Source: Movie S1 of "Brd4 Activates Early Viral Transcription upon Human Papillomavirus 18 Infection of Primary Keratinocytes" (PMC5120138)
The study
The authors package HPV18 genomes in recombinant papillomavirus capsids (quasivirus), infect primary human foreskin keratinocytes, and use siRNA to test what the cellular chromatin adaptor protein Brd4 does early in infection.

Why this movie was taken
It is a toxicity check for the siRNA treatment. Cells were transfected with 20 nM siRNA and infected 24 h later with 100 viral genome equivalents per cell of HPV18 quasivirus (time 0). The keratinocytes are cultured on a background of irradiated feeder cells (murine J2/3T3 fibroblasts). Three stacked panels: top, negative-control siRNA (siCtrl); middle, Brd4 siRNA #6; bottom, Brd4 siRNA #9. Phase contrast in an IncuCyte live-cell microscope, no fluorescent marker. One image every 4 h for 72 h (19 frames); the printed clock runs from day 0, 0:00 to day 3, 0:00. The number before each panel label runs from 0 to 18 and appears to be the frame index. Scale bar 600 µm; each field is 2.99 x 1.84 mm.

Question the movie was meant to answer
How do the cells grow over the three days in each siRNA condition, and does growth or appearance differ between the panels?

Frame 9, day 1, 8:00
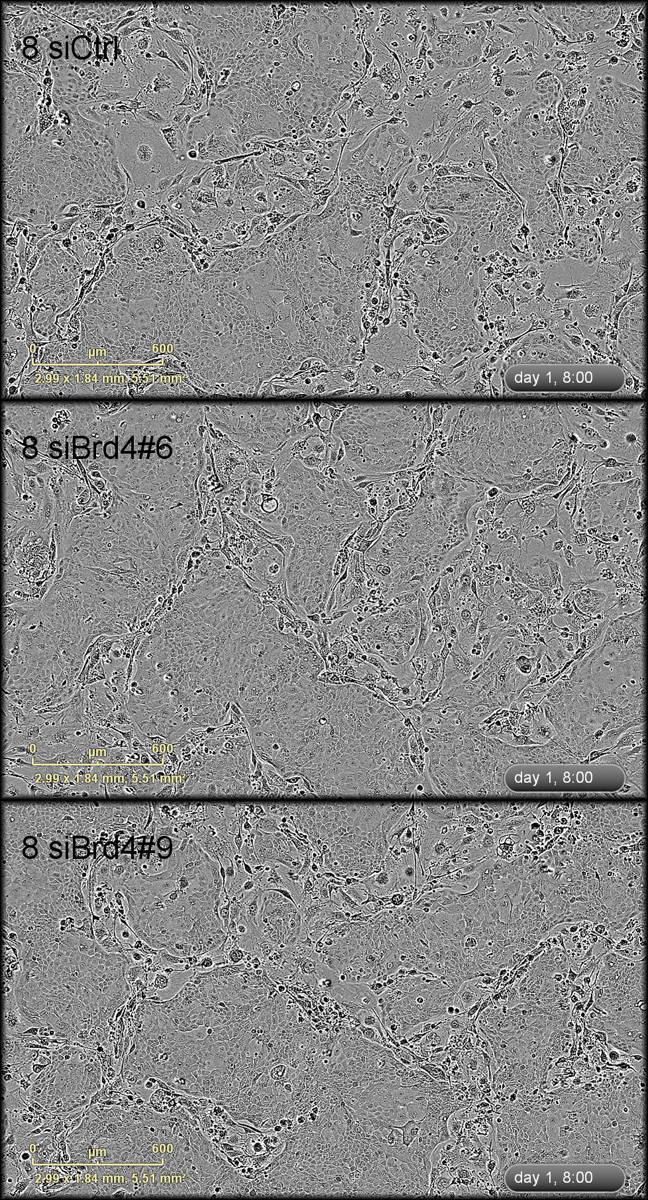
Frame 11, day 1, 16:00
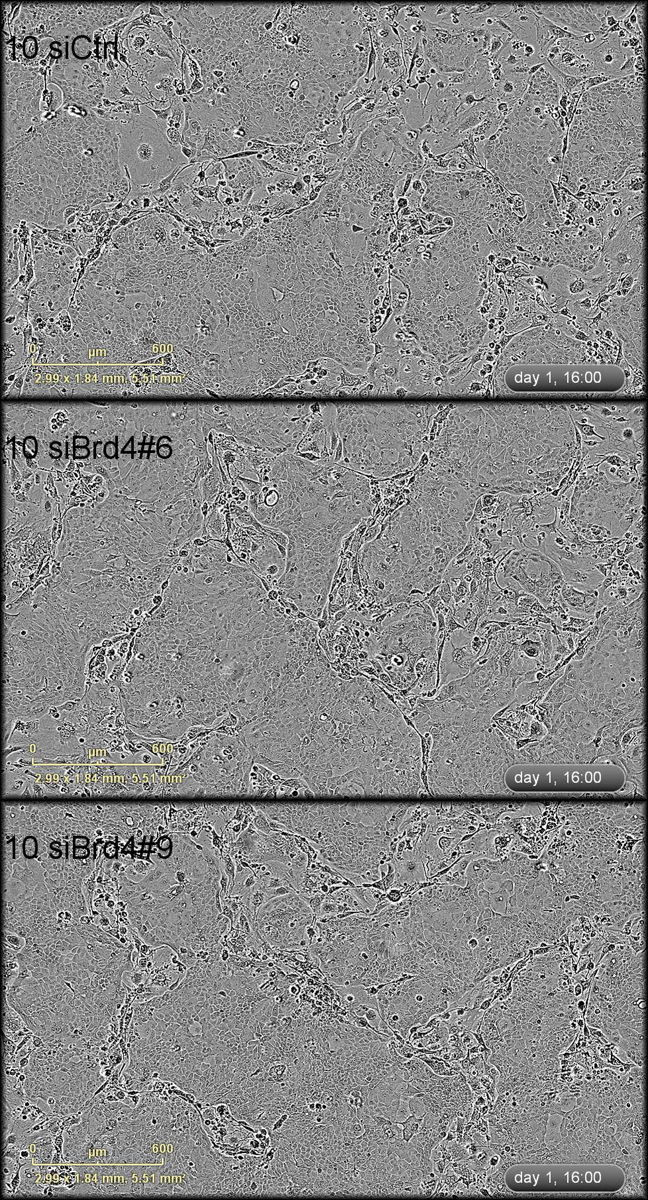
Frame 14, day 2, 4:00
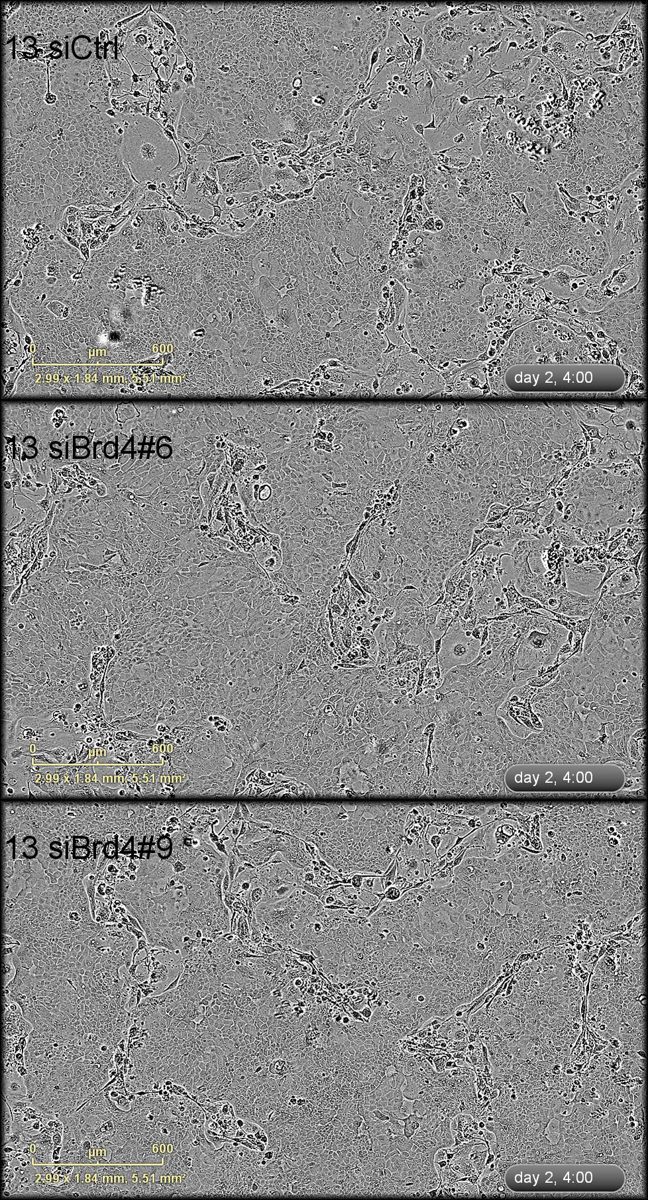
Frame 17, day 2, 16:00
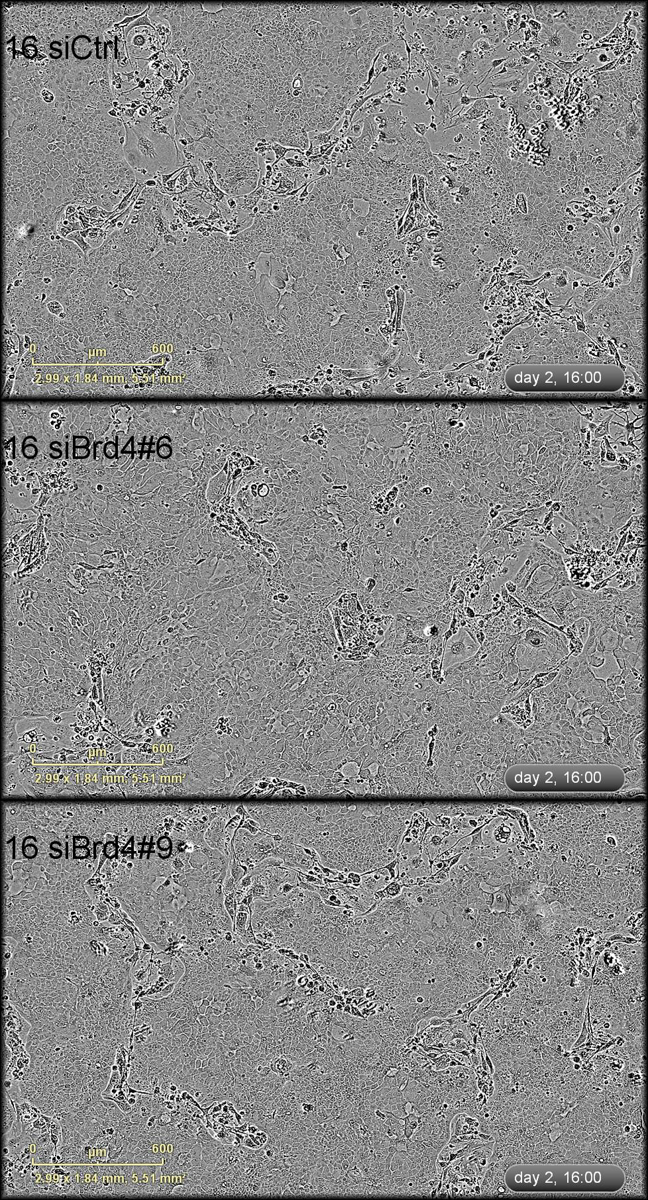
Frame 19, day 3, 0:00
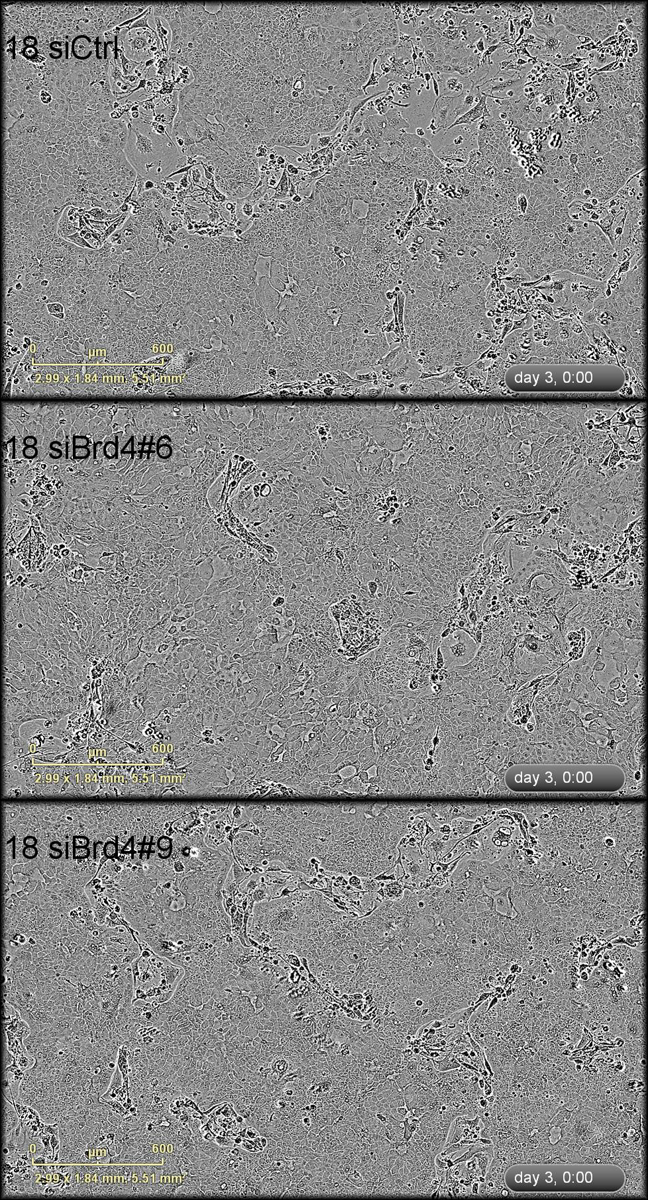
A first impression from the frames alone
Feeder cords thin, break and round up into clumps like a pinching film, with a delay between breakage and collapse. The non-dividing feeders form cords between epithelial sheets that later break into compact islands ringed by cobblestone. One siBrd4#6 fragment keeps its length for at least 4 h after its cord breaks, then collapses between day 2, 12:00 and 16:00. Free elastic recoil would be faster. Adhesion may hold the fragment until it fails, or it may be reshaped by feeder contraction, epithelial pushing or feeder death. Thin strands tend to break first, which suggests a width-dependent instability at a boundary between two tissues, but this was not tested.

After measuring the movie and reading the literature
Growing skin cells break up bands of feeders
As skin-cell sheets grow, bands of feeder cells between them break and shrink in all three fields, but of five breaks checked only two showed a delay before shortening, each came down to about one linking cell, and nothing showed a liquid-like film pinching off.

What cannot be settled comes first. Cells are unlabelled and imaged every 4 h, so feeder identity, death, and who pulls or pushes whom are untested. The test that the pinching idea needs most, more breakage at thin places in forward time only, came out against it.

What is seen: keratinocyte sheets spread over a bed of non-dividing fibroblasts, sweep spindle cells into cords along the seams, and from about 40 h many cords break and leave islands. This happens in 3 of 3 panels, control siRNA included. It is strongest in the siBrd4#6 field, where skeleton length falls from 14.2 to 7.7 mm, but one field per condition says nothing about Brd4.

I examined five breaks. A delay before shortening appears in 2 of 5, both in siBrd4#6. In the central cord the timing matches the first reader: joined at 52 h, broken at 56 h, long at 60 h, compact at 64 h. The far-end cell, however, moved less than 15 um from 60 to 64 h while the stretch beside it dropped to sheet background. One linking cell vanished from between; the piece did not reel in its end. The left cord goes the other way: a single stretched cell appears to round up and retract about 220 um after a delay (by eye). In the other three, a #9 strand parted, spanned the gap again and was then lost; a second #9 link vanished with its ends in place; and a siCtrl piece stayed rod-like to 72 h.

Area was not conserved in either fragment that could be scored (-43% and -39%). The first became compact; the second shrank with its shape unchanged. Seven other fragments merged in the mask and were not scored.

Thin segments are lost more often (rho -0.29), but time reversal gives -0.26. Wide regions lose width rather than gain it, although the reversed test does so too, so that measure is weak.

The best reading, about 70%, is the ordinary fate of a feeder layer: sheets close in while single feeders round up, die or let go. Against it, siCtrl area hardly falls and the left #6 strand looks like retraction. Delayed single-cell retraction is a live rival at about 20%.

The source paper uses the movie as a growth check and plots total confluence. The nearest paper opened, PMC5801505, says that keratinocyte colonies push feeders away and outcompete them. What is left is a detail seen twice.

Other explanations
1) Pinching film or width-dependent instability: about 5%. For: thin places break more often. Against: time-reversed control gives nearly the same correlation and wide regions do not thicken (weak, since the backward test behaves likewise); area not conserved in 2 of 2; a link re-formed in 1 of 5; uniform encroachment also breaks thin cords first.
2) Strand held by adhesion, then retracting at single-cell scale: about 20%. For: 2 of 5 breaks shorten after a delay, and #6 left looks like a retracting cell. Against: 3 of 5 show no such delay; the end cell in break 1 is fixed; identity across 4 h is uncertain. It would be ordinary single-cell detachment, not a tissue-scale recoil.
3) Contraction of surviving feeders as a contributor: about 30%. For: the upper #6 fragment compacts. Against: its far-end cell stays behind; the lower island's aspect ratio is unchanged (1.46 to 1.43), the siCtrl fragment stays rod-like.
4) siRNA effect: not supported, one field per condition; control shows breakage; Fig. S1 confluence ends similar.
5) Imaging artefact: stage shifts up to about 7 px and focus changes, but breaks are seen at cell level. Rivals 2 and 3 overlap with the best reading, so percentages need not sum to 100.

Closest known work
Nearest: PMC5801505 (opened), review stating that keratinocyte colonies 'pushed away the surrounding feeder cells' (citing Rheinwald & Green 1975) and that feeders are gradually outcompeted by confluence. Same system and outcome. Left over: only the cell-level details of how cords break, which are anecdotal here.
PMC10008632 (opened): smooth-muscle sheets tear, dewet and round into clusters; one cell type, no advancing epithelium.
PMC6589087 (opened): HT1080 cells segregate from HaCaT by repulsion while NIH3T3 stay interspersed; feeders here are growth-arrested and do segregate.
PMC6904747 (opened): image separation of keratinocyte colonies from 3T3-J2 feeders; no cord breakage in passages read.
PMC8478414 (abstract only): fibroblast monolayers condense under contraction.

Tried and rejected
Fixed texture threshold failed because focus and contrast vary; replaced by a per-frame background-normalised threshold, checked by overlay. Width-survival correlation looked supportive but failed time reversal. Two component tracks missed their seeds; the central island was tracked again. My earlier statement that the lower #6 island rounds up is withdrawn: its aspect ratio does not change. My earlier reading that end cells do not move is narrowed to one fragment: #6 left goes the other way. Only 2 of 9 fragments could be scored for area. Ten title-and-abstract searches found no paper on feeder-cord rupture, which is weak evidence.

